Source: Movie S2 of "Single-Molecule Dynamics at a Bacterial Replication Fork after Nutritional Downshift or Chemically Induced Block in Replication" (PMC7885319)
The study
The authors track single molecules of three replication proteins, helicase DnaC, primase DnaG and lagging-strand polymerase DnaE, in live Bacillus subtilis, in normal growth and after drugs that damage DNA, inhibit the polymerase PolC or induce the stringent response.

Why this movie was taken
It is an example of the raw tracking data for DnaG in untreated, exponentially growing cells. DnaG-mVenus, made from its own gene locus, is the only DnaG in the cell. Excitation is by a 514-nm laser, strong enough to bleach most fluorophores so that single molecules can be followed. Single panel, fluorescence shown in false colour (apparently blue low, yellow to red high). White outlines mark cells; the small red circles are not explained, but probably mark detected spots. Frames are 20 ms apart, played at 50 frames/s (real time), about 10 s in all, with a clock at top left. No scale bar.

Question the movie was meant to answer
Where in the cells do DnaG molecules appear, and how do they move over time?

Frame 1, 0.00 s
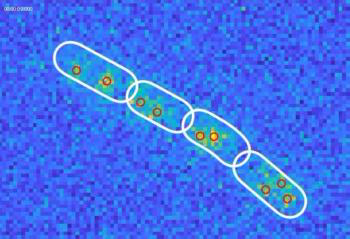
These four *Bacillus subtilis* cells, lying end to end in a chain, are copying their chromosomes with DnaG, the primase, as part of the machinery. At each fork the helicase DnaC unwinds the duplex, and DnaG docks on it to lay down short RNA primers. The lagging strand needs a new primer for every Okazaki fragment; DnaE extends it before PolC takes over. From other work, primase binds the helicase only transiently in *E. coli* but stably in a close *Bacillus* relative, *Geobacillus stearothermophilus* [PMC5204125]. How long DnaG stays at a *B. subtilis* fork is therefore an open question. The movie probes it: all DnaG carries mVenus, and bleaching thins the population until single molecules can be followed.

At the start, DnaG is present in all four cells, as a faint haze above background plus two or three marked spots per cell. The haze probably combines molecules moving too fast to form a spot within one exposure with some cell autofluorescence. Spots should be DnaG that is bound or moving slowly. They lie inside the cell bodies. Three cells have one near the middle, including the brightest, in the third cell, while the first cell's two flank its middle. That fits forks on the nucleoid, but neither DNA nor replisome is marked. Brightness in one frame cannot say how many molecules a spot holds, or how long any stays.

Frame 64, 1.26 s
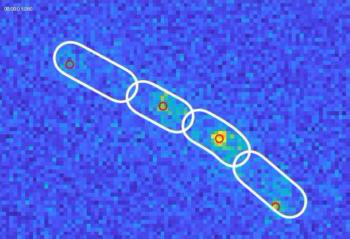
DnaG in the first cell gives the clearest sign of a bound stay so far. A spot just past mid-cell, on the second-cell side, keeps nearly one place from 0.14 to 0.36 s, through twelve successive exposures. It is there again around 0.48 to 0.56 s, then moves toward the free pole by 0.62 s. Through most of 0.80 to 1.24 s DnaG is back within about a tenth of a cell length of the site, and at 1.26 s it is gone. Repeated docking on helicase at one fork would look like this, though a blinking molecule or slow diffusion near mid-cell could too. The cell's total signal then stands at about half its starting level, as release followed by bleaching, or bleaching alone, would leave it.

Elsewhere DnaG turns over faster. In the second cell a bright signal appears in the first-cell half at 0.66 s and shifts about, mostly around the middle after 0.98 s. The third cell's mid-cell spots come and go, with none marked at 0.84 s and a strong one at 1.26 s. Its total signal rises by more than half after 0.98 s, which bleaching cannot explain; mVenus leaving a dark state or DnaG moving into focus could.

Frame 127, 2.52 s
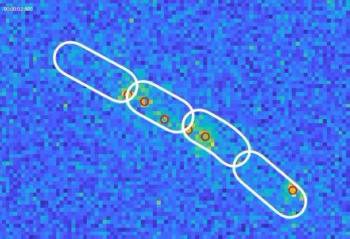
DnaG in the third cell switches from a brief stay to free movement. After signal has ranged between the ends and the middle, one bright spot keeps nearly the same place just past mid-cell from 1.74 to 1.90 s, through nine successive exposures, as primase tethered at a fork would. It then shifts to the fourth-cell end by 1.96 to 2.00 s, signal passes back through the middle around 2.08 to 2.20 s, and from about 2.34 to 2.48 s it lies near the second-cell end. This stepwise path favours one molecule that was released and then diffused, although other fluorescent DnaG in the cell leaves its identity uncertain.

The fourth cell shows no comparable stay. Its brightest spot changes sides, from the third-cell half at 1.48 s to the free-pole half around 1.62 to 1.66 s, back by 1.74 s, and to the free pole at 2.38 to 2.40 s.

The brighter background outside cells at 2.52 s reflects a changed display scale. Measured against background noise instead, the mean signal of the four cells has fallen by about a quarter since the first second, as expected of bleaching.

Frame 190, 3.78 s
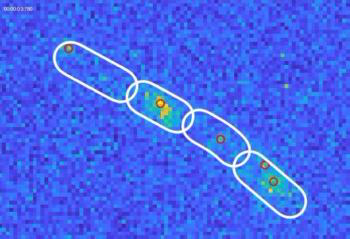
DnaG in the second cell becomes the most conspicuous signal and travels most of the cell's length, as unbound primase should. Bright signal flickers around the end shared with the first cell from 3.14 to 3.42 s, is near mid-cell at 3.44 to 3.46 s and near the third-cell end by 3.50 s. It is back at the first-cell end by 3.52 to 3.58 s, and after a weaker run toward the third-cell end at 3.74 s it is elongated near mid-cell at 3.78 s. The steps near 3.42 to 3.50 s favour one molecule in transit, and the elongation suggests movement within the exposure. Where the outlines overlap, the owner cell is uncertain.

The third cell's DnaG is looser than at its earlier hold. A bright spot just beyond the middle at 2.72 s gives way to weaker spots at both ends, and signal recurs in the half facing the fourth cell around 2.82 to 2.98 s and 3.06 to 3.28 s without keeping one place. Only faint spots remain there by 3.78 s, through release or bleaching. Near-polar signal argues against reading every bright spot as fork-bound primase.

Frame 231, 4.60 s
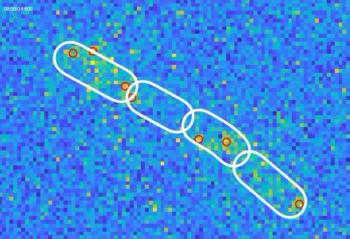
DnaG shows two tempos here. In the second cell it keeps moving: bright signal near mid-cell to 3.82 s shifts toward the first-cell end by 3.86 to 3.88 s and sits around the boundary the two outlines share from 3.90 to 3.96 s. The stepwise approach suggests primase reaching the second cell's own pole, though the imprecise outlines leave the owner uncertain. That signal is gone by 3.98 s, and by 4.06 s the main third-cell signal is at the fourth-cell end.

In the fourth cell, by contrast, bright DnaG slows. It comes from near the free pole at 4.18 s and stays close to the middle from 4.20 to 4.30 s, six exposures, though it still shifts within that region. It then runs to the free pole at 4.34 s and is back near mid-cell by 4.40 to 4.44 s. Weaker signal lies in the third-cell half from 4.50 to 4.58 s and at the pole by 4.60 s. This fits slow or confined DnaG that is soon released; binding at a fork is only one option, and continuity between molecules is unproven.

At 4.60 s the background speckle is strongly amplified, as expected if each frame is rescaled to a dimmer maximum.

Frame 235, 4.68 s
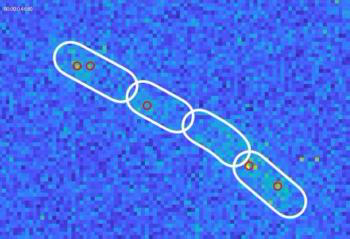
DnaG's two tempos now appear frame by frame. Most molecules are caught for a single 20-ms exposure: the fourth cell's spot at the free pole is gone by 4.62 s, so it was probably a passing molecule or noise rather than a stable stay. The third cell's spots change place in nearly every frame and are absent at 4.68 s. A freely diffusing protein this size should cross a good part of the cell between exposures, so such breaks are expected.

Two sites hold DnaG a little longer. In the second cell, a bright spot appears at 4.66 s between the middle and the first-cell end, and a much weaker one occupies nearly the same place at 4.68 s. In the fourth cell, a spot near mid-cell shifts only slightly from 4.64 to 4.68 s. Both fit brief binding, perhaps at a fork, but two or three frames cannot exclude slow diffusion or successive visitors. The calmer background probably reflects rescaling, not loss of DnaG.

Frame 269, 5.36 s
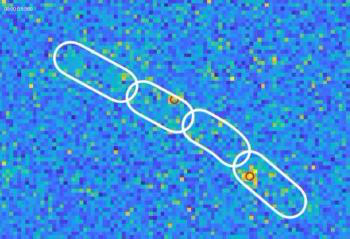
DnaG in the fourth cell roams the half toward the free pole and slows there briefly, visiting the region just past mid-cell without settling. A compact, bright spot lies past mid-cell at 4.90 s, is near the pole at 4.94 s and back part of the way at 4.96 to 4.98 s. After a quiet spell around 5.02 to 5.08 s, signal returns at 5.12 s. From 5.18 to 5.22 s it stays about three-quarters of the way along the cell, then shifts nearly to mid-cell by 5.26 to 5.30 s. Slow diffusion in that half explains this at least as well as repeated docking at one fork, because the stopping places differ. By 5.36 s the only marked spot inside the cell is near the third-cell end.

The third cell's DnaG moves the same way. Signal near the fourth-cell end from 4.72 to 4.86 s shifts inward by 4.88 s, then lies broadly in the second-cell half from 4.94 to 5.08 s and is near mid-cell at 5.12 s. That progression suggests a molecule crossing the cell. The second cell's site from 4.66 to 4.68 s is empty by 4.80 s, so any stay there was short. Bright spots this late show that some DnaG remains unbleached.

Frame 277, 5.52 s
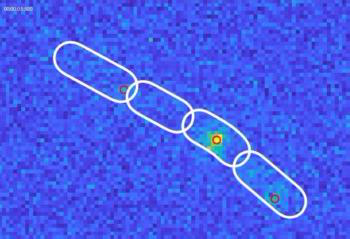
DnaG in the third cell appears to go from searching to being held. No spot is marked there at 5.42 s. A spot lies at one side near the fourth-cell end at 5.44 s, at the opposite side at 5.46 s and just past mid-cell at 5.50 s. By 5.52 s, only slightly displaced, it is the brightest signal in the chain. Primase slowing as it docks on helicase would concentrate its light like this, but a second molecule arriving or an mVenus recovering from a dark state could too. The glow around it suggests some DnaG is still moving.

In the fourth cell, DnaG near the third-cell end at 5.36 s shifts toward the middle in one exposure, suggesting diffusion. Signal then appears at the free pole, and by 5.50 to 5.52 s it is back in the often-revisited region past mid-cell. It looks weaker at 5.52 s partly through rescaling to the third cell's spot, so loss cannot be inferred.

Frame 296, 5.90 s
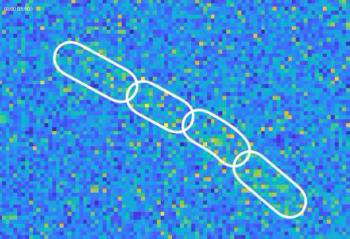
DnaG in the fourth cell now gives its clearest candidate for a bound stay. A compact, bright spot just past mid-cell, toward the free pole and near one side, is there in every exposure from 5.54 to 5.76 s, shifting far less than a freely moving molecule would. This is probably DnaG tethered for about 0.24 s, plausibly to helicase at a fork. Rapid replacement by successive molecules would look the same. It dims at 5.70 s while a second signal rises toward the third-cell end, so at least two DnaG molecules were probably fluorescent in this cell.

The site is empty at 5.78 s. From 5.78 to 5.86 s bright, shifting signal lies toward the third-cell end, and at 5.88 s it is near mid-cell. The held molecule, now released, or the second one could be its source. The third cell's bright spot lasts only from 5.52 to 5.56 s and shifts as it goes, so any docking there was very brief.

By 5.90 s no cell has a marked spot. Release, a dark mVenus state and bleaching could all contribute, and the amplified speckle reflects rescaling.

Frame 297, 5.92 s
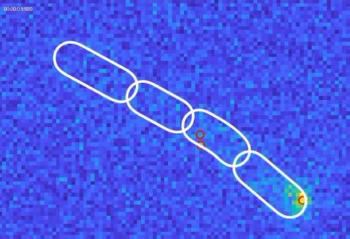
DnaG reappears abruptly in the fourth cell, at the free pole rather than at the often-revisited site past mid-cell. In one 20-ms exposure this cell goes from no marked spot to a bright one at the pole's edge, with a broader glow reaching inward. The glow suggests primase moving during the exposure, perhaps slowing or turning back at the cell end, though two molecules close together would look similar. Forks usually lie on the nucleoid, which tends to leave the extreme pole free, so this is probably not DnaG priming at a fork.

The gap at 5.90 s therefore did not mean the fourth cell had run out of usable fluorophore. Measured against background noise, the cell's total signal then was only about half that at 5.92 s. Blurring alone would spread the light without removing it, so a brief dark mVenus state or movement out of focus is more likely.

The third cell's two marked spots near the second-cell end are faint, one on the cell edge, and may be noise. The calmer background again reflects rescaling.

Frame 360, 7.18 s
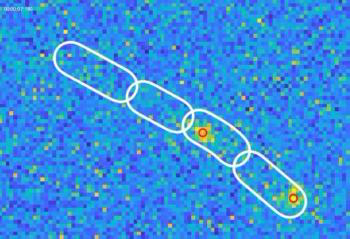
DnaG in the third cell ranges over almost the whole cell, as primase searching for a fork would. Fluorescence there rises after 6.26 s to more than twice its previous level, so at least one mVenus had newly become visible. Bright signal is near the second-cell end at 6.36 s, at the fourth-cell end from 6.42 to 6.50 s and again at 6.70 to 6.76 s, and around mid-cell from 6.90 to 6.98 s. There it swings across the cell's width rather than holding still. By 7.18 s DnaG lies toward the second-cell end.

The fourth cell shows the opposite tempo. Its signal moves from the free pole at 5.92 s to the third-cell half by 6.00 s, then stays just past mid-cell from 6.04 to 6.14 s, six exposures, at the place held from 5.54 to 5.76 s. That return strengthens the case for a fixed docking site, perhaps a fork. DnaG then moves to the third-cell half by 6.18 s, later reaching the free pole.

The first cell has only faint spots and the second none clearly its own. Against background noise, the second averages well under a quarter of its level in the first second, so bleaching has probably depleted it.

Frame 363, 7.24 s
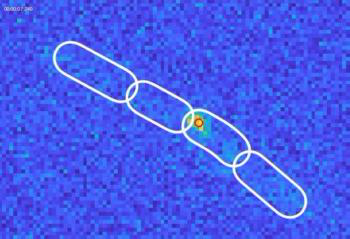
DnaG in the third cell stays near the second-cell end and seems to slow there. Its broad signal at 7.18 s breaks into two weak spots at 7.20 s, one where the two cell outlines overlap, so its owner is unclear. A compact spot follows at 7.22 s and barely moves by 7.24 s, when it dominates the chain. Primase that shifts and then holds for two exposures could be docking, but 20 to 40 ms is too short to separate binding from confined diffusion near the cell end. The site also lies well away from the mid-cell region visited earlier, so a fork is only one possibility. The fainter glow reaching inward suggests movement during the exposure or a second molecule.

In the fourth cell, DnaG lingers around the free pole through 7.22 s, shifting and weakening, as expected of mobile primase. By 7.24 s no spot is marked there. Release, blurring or bleaching could explain that, and rescaling to the third cell's bright spot could hide weak DnaG.

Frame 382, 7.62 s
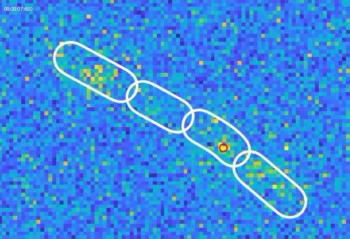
DnaG in the third cell behaves as mobile primase, pausing at one end and then crossing the cell. Signal stays near the second-cell end from 7.24 to 7.36 s but shifts across that pole, which favours confined diffusion over the docking I suggested. At 7.38 s bright signal stretches from that end to near mid-cell. At 7.40 s it is past mid-cell, elongated across the cell's width as if moving during the exposure, and by 7.44 s it is at the fourth-cell end. Intermediate positions in successive exposures favour one molecule crossing most of the cell in about 0.08 s, although two molecules at 7.38 s cannot be excluded. Signal is still in that half to 7.52 s. The cell then dims sharply, as release of light by a single bleaching or dark-state event would produce. A weak, compact spot lies between mid-cell and that end at 7.62 s, possibly a new docking.

The first cell still has fluorescent DnaG: a bright spot near its free pole at 7.56 s is followed by broad mid-cell signal, probably fast-moving primase. The fourth cell alternates between weak spots near its free pole and diffuse signal, visible partly because the display is rescaled. The second still shows no clear spot of its own.

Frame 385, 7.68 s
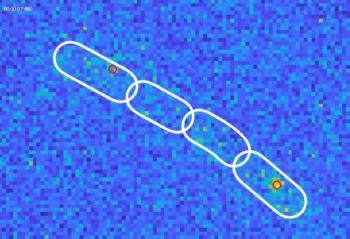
DnaG in the fourth cell gathers from diffuse signal into one compact spot, as expected if primase slows or briefly binds. Broad signal at 7.62 s gives way to two weak spots at 7.64 s, one near the third-cell end and one at the cell's side. Two brighter spots flank mid-cell at 7.66 s, and at 7.68 s a single strong spot lies between them, just past mid-cell toward the free pole. This is close to the often-revisited region, which strengthens the case for a preferred site there, perhaps a fork. One exposure cannot show binding, and either molecule, both together or a third could be the source.

The third cell's possible docking lasts two exposures at most: its DnaG shifts and broadens at 7.64 s, then only diffuse signal remains, so slow diffusion fits as well as release or bleaching. The first cell's mid-cell signal disperses within one exposure, supporting fast-moving primase; its faint marked spot at 7.68 s may be noise. Rescaling to the fourth cell's spot dims everything else.

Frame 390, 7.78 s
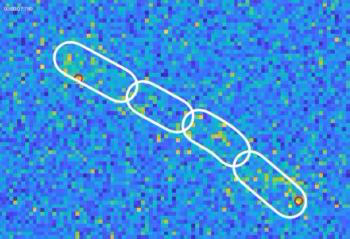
DnaG in the fourth cell holds its compact form for only about two exposures before the signal disperses, as expected of a very brief docking or of slow diffusion. The bright spot just past mid-cell at 7.68 s is still compact at 7.70 s, slightly closer to the free pole. By 7.72 s only diffuse signal remains in that half. Release from helicase, bleaching or a dark mVenus state would each end it. A weak spot near the cell's side at 7.76 s and one at the free pole at 7.78 s, with a broad streak past mid-cell, suggest mobile primase, perhaps more than one molecule.

The drift toward the pole weakens my reading of 7.68 s as support for a fixed fork site.

The first cell's faint spots, first in the second-cell half and then near its free pole, may be mobile DnaG or noise. At 7.72 s the only marked spot lies far outside any cell, so in these rescaled, dim frames a marker alone does not establish DnaG.

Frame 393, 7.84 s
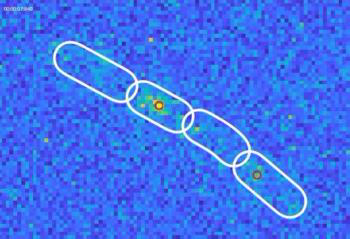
DnaG in the second cell settles near mid-cell, in this cell's clearest candidate for a bound stay so far. No spot is marked there at 7.78 s, but one appears at 7.80 s and keeps almost the same place at 7.82 and 7.84 s, becoming more compact and standing out more from the background. Freely diffusing primase should have moved farther over three exposures, so it is probably tethered, plausibly to helicase at a fork. Slow diffusion or successive visitors remain possible, and the surrounding glow suggests some mobile DnaG. The second cell therefore had not run out of fluorescent DnaG, as I had suggested at 7.18 s.

In the fourth cell, weak spots linger near the free pole to 7.82 s, while another appears near the third-cell end and shifts inward by 7.84 s, probably slow or confined primase. Brief spots in the first and third cells may be mobile DnaG or noise, and rescaling to the second cell's spot could hide weak molecules.

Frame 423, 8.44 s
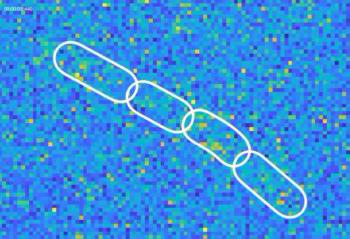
DnaG in the second cell strengthens its case for a bound stay. The mid-cell spot first seen at 7.80 s is detected close to the same place in nearly every exposure to 8.10 s, with only short gaps near 7.92 and 7.98 s, and is gone by 8.12 s. One molecule held for about 0.3 s, plausibly on helicase at a fork, would explain this. The gaps could be blinking or replacement, and a slow drift of about a tenth of the cell length leaves slow diffusion possible.

The first cell shows the contrast: its signal lies at the free pole at 7.94 s, then successively nearer the second-cell end through 8.24 s, staying broad, as mobile primase would. One travelling molecule is possible but unproven.

In the third cell, DnaG recurs near the second-cell end without holding one spot, suggesting loose confinement. The fourth cell's DnaG is also in motion: it is just past mid-cell around 8.20 to 8.24 s, moves stepwise toward the free pole from 8.28 s and is very bright there at 8.34 to 8.36 s. Its passage past mid-cell is therefore not evidence of docking. By 8.44 s no spot is marked, only diffuse signal amplified by rescaling; release, fast movement or bleaching could contribute.

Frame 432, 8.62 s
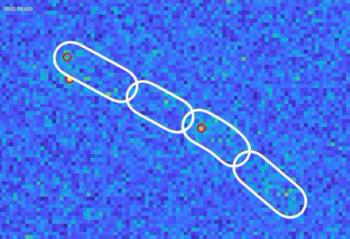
DnaG in the third cell behaves as loosely confined, mobile primase in the half facing the second cell. Diffuse signal at 8.44 s is followed by a faint spot there at 8.48 s. Two adjacent spots then lie toward one side at 8.50 and 8.52 s, both slightly displaced between exposures. Two slow molecules, or one smeared by movement, would look like this. Only an edge marker remains at 8.56 s and none at 8.60 s, before a small spot returns in that half at 8.62 s. This recurrence is too scattered to identify a fork.

The first cell's signal is near the second-cell end at 8.48 s, then around the free pole by 8.56 to 8.60 s, where a broader glow suggests mobile DnaG. Its edge spot at 8.62 s is only about a pixel wide and may be noise.

The second cell shows no return to its mid-cell site, only diffuse signal. The fourth has a marked spot for one exposure, at 8.54 s between the third-cell end and the middle, too brief to separate a passing molecule from docking. Release, fast diffusion or bleaching could explain the quiet in both.

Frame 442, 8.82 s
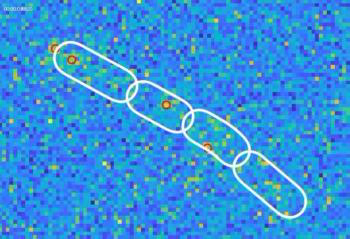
DnaG in the third cell lingers in the half facing the second cell, then disperses, as expected of loosely confined primase. The spot at 8.62 s is followed by two near that pole at 8.66 s, a bright one within a broader glow at 8.68 s, and a compact one slightly farther inward at 8.70 to 8.72 s. By 8.76 s only diffuse signal remains. The shifts between sites favour slow diffusion, or more than one molecule, over a stay at one fork. At 8.74 s, as that spot goes, a bright one appears for a single exposure in the second cell, toward its first-cell end. It is well away from the third cell, so it is probably a separate molecule caught in passing.

DnaG in the fourth cell brightens near mid-cell. Two spots at 8.72 and 8.74 s give way to one between them at 8.76 s and one closer to the third-cell end and cell side at 8.78 s. None is marked at 8.82 s. Brief binding is possible, but the drift again argues against a fixed site.

The second cell's weak spots near mid-cell at 8.78 and 8.82 s may be primase returning. At 8.82 s rescaling makes the noise almost as bright, so these spots and the edge markers are uncertain.

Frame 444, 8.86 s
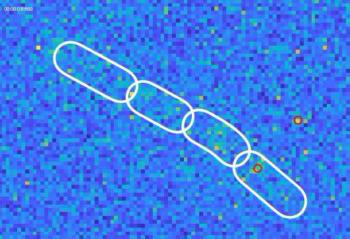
DnaG shows itself only in passing here, with no stay longer than one exposure, as expected of mostly mobile primase with few molecules still fluorescent. In the third cell, a spot several pixels wide appears near mid-cell at 8.84 s, where DnaG also appeared at 6.56 and 6.96 s. By 8.86 s only weak, scattered signal remains there. Another visit to a fork would fit, but so would a chance crossing, and release, fast diffusion or bleaching could each have ended it.

DnaG then probably appears in the fourth cell near the third-cell end, as a faint spot within a slightly broader glow. It is more likely a separate molecule than one that crossed the septum. An equally conspicuous marker lies outside any cell, so this detection remains weak.

The second cell's mid-cell spot is gone by 8.84 s, so the primase return I suggested at 8.82 s gains no support and may have been noise. The first cell's markers vanish too.

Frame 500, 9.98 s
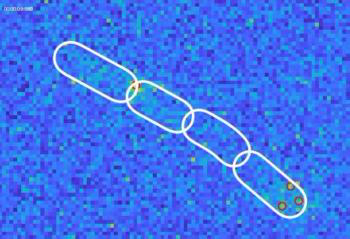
DnaG in the second cell becomes bright again and roams the cell's length, the clearest free movement in that cell since about 4 s. Signal in the first-cell half at 8.96 s passes to the third-cell end by 9.02 to 9.08 s, is near mid-cell at 9.12 s and back in the first-cell half at 9.14 s. It lingers there, shifting, to 9.46 s, reaches the third-cell end again by 9.48 to 9.52 s and returns by 9.60 s. The stepwise passages favour one primase diffusing without docking. The cell's total signal about doubles from its low level before 8.9 s, so mVenus probably left a dark state or came into focus.

The other cells hold weaker DnaG. In the fourth, spots between mid-cell and the third-cell end at 9.04, 9.42 and 9.60 s alternate with spots at that end and past the middle, so mobile primase explains them better than a second fork. Signal is near the free pole by 9.78 s, and three weak spots surround a faint glow there at 9.98 s. The third cell's signal near the fourth-cell end around 9.24 to 9.34 s does not persist.

Measured against background noise, the mean cell signal is now about 40 per cent of that in the first second, as bleaching would produce.

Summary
In *B. subtilis*, helicase DnaC opens the fork, and primase DnaG docks on it to lay down RNA primers for each Okazaki fragment. At 0.00 s all four cells show DnaG spots over a faint haze. Measured against background noise, the mean cell signal falls to about 40 per cent of its first-second level by the end, as bleaching would produce. Most DnaG moves freely: third-cell signal ranges over the whole cell from 6.28 to 7.52 s, crossing it in about 0.08 s at 7.36 to 7.44 s, and second-cell signal does the same from 8.96 to 9.60 s.

Against this, DnaG sometimes holds still near mid-cell: in the first cell from 0.14 to 0.36 s, with returns until 1.24 s; in the third from 1.74 to 1.90 s; in the fourth from 5.54 to 5.76 s; and in the second from 7.80 to 8.10 s. These are probably tethered primase, plausibly on helicase. Total signal in a cell also rose abruptly at times (third cell after 0.98 and 6.26 s), so a quiet cell had not always lost its fluorophore.

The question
The movie answers partly. DnaG appears throughout the cells, including the poles (4.34, 5.92, 8.34 s). It moves in two ways: roaming, with typical steps of about a sixth of a cell length per exposure (third cell, 6.28 to 7.52 s), and brief holds of about 0.2 to 0.3 s, with steps about three times smaller. The companion helicase movie shows the contrast: in one cell, two DnaC foci keep the same places and stand out in over 90 per cent of frames for 10 s, whereas no DnaG hold site checked is bright in more than a quarter of frames. The movie does not show that held DnaG sits at forks, because neither DNA nor replisome is marked. Nor can it give reliable residence times or bound fractions: bleaching, blinking and molecule replacement look alike, and faint markers can be noise. Pooled tracks from many cells are needed.

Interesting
1. DnaG holds lasted about 0.2 to 0.3 s. From other work, *B. subtilis* Okazaki fragments are 1 to 2 kb [PMC11352351], and in *E. coli* a new clamp is loaded at each fork about every 2 s [PMC5403216]. DnaG might therefore stay for one priming event and leave. Low confidence: four cases, any of which bleaching could have ended. Test by varying the dark interval between exposures, with a DnaG mutant that cannot bind DnaC as control.

2. The fourth cell's DnaG held from 5.54 to 5.76 s and again from 6.04 to 6.14 s at indistinguishable places, with signal at both cell ends in between. This could be one fork visited twice. Moderate confidence in the site, low in its identity. Test with a labelled clamp loader, DnaX, in a second channel.

3. Primase binds helicase transiently in *E. coli* but stably in a close *Bacillus* relative [PMC5204125]. DnaG's brief holds, beside steady DnaC foci, suggest exchange at the *B. subtilis* fork. Low to moderate confidence, since the movies show different cells and mVenus bleaches. Test by imaging both proteins in one cell.

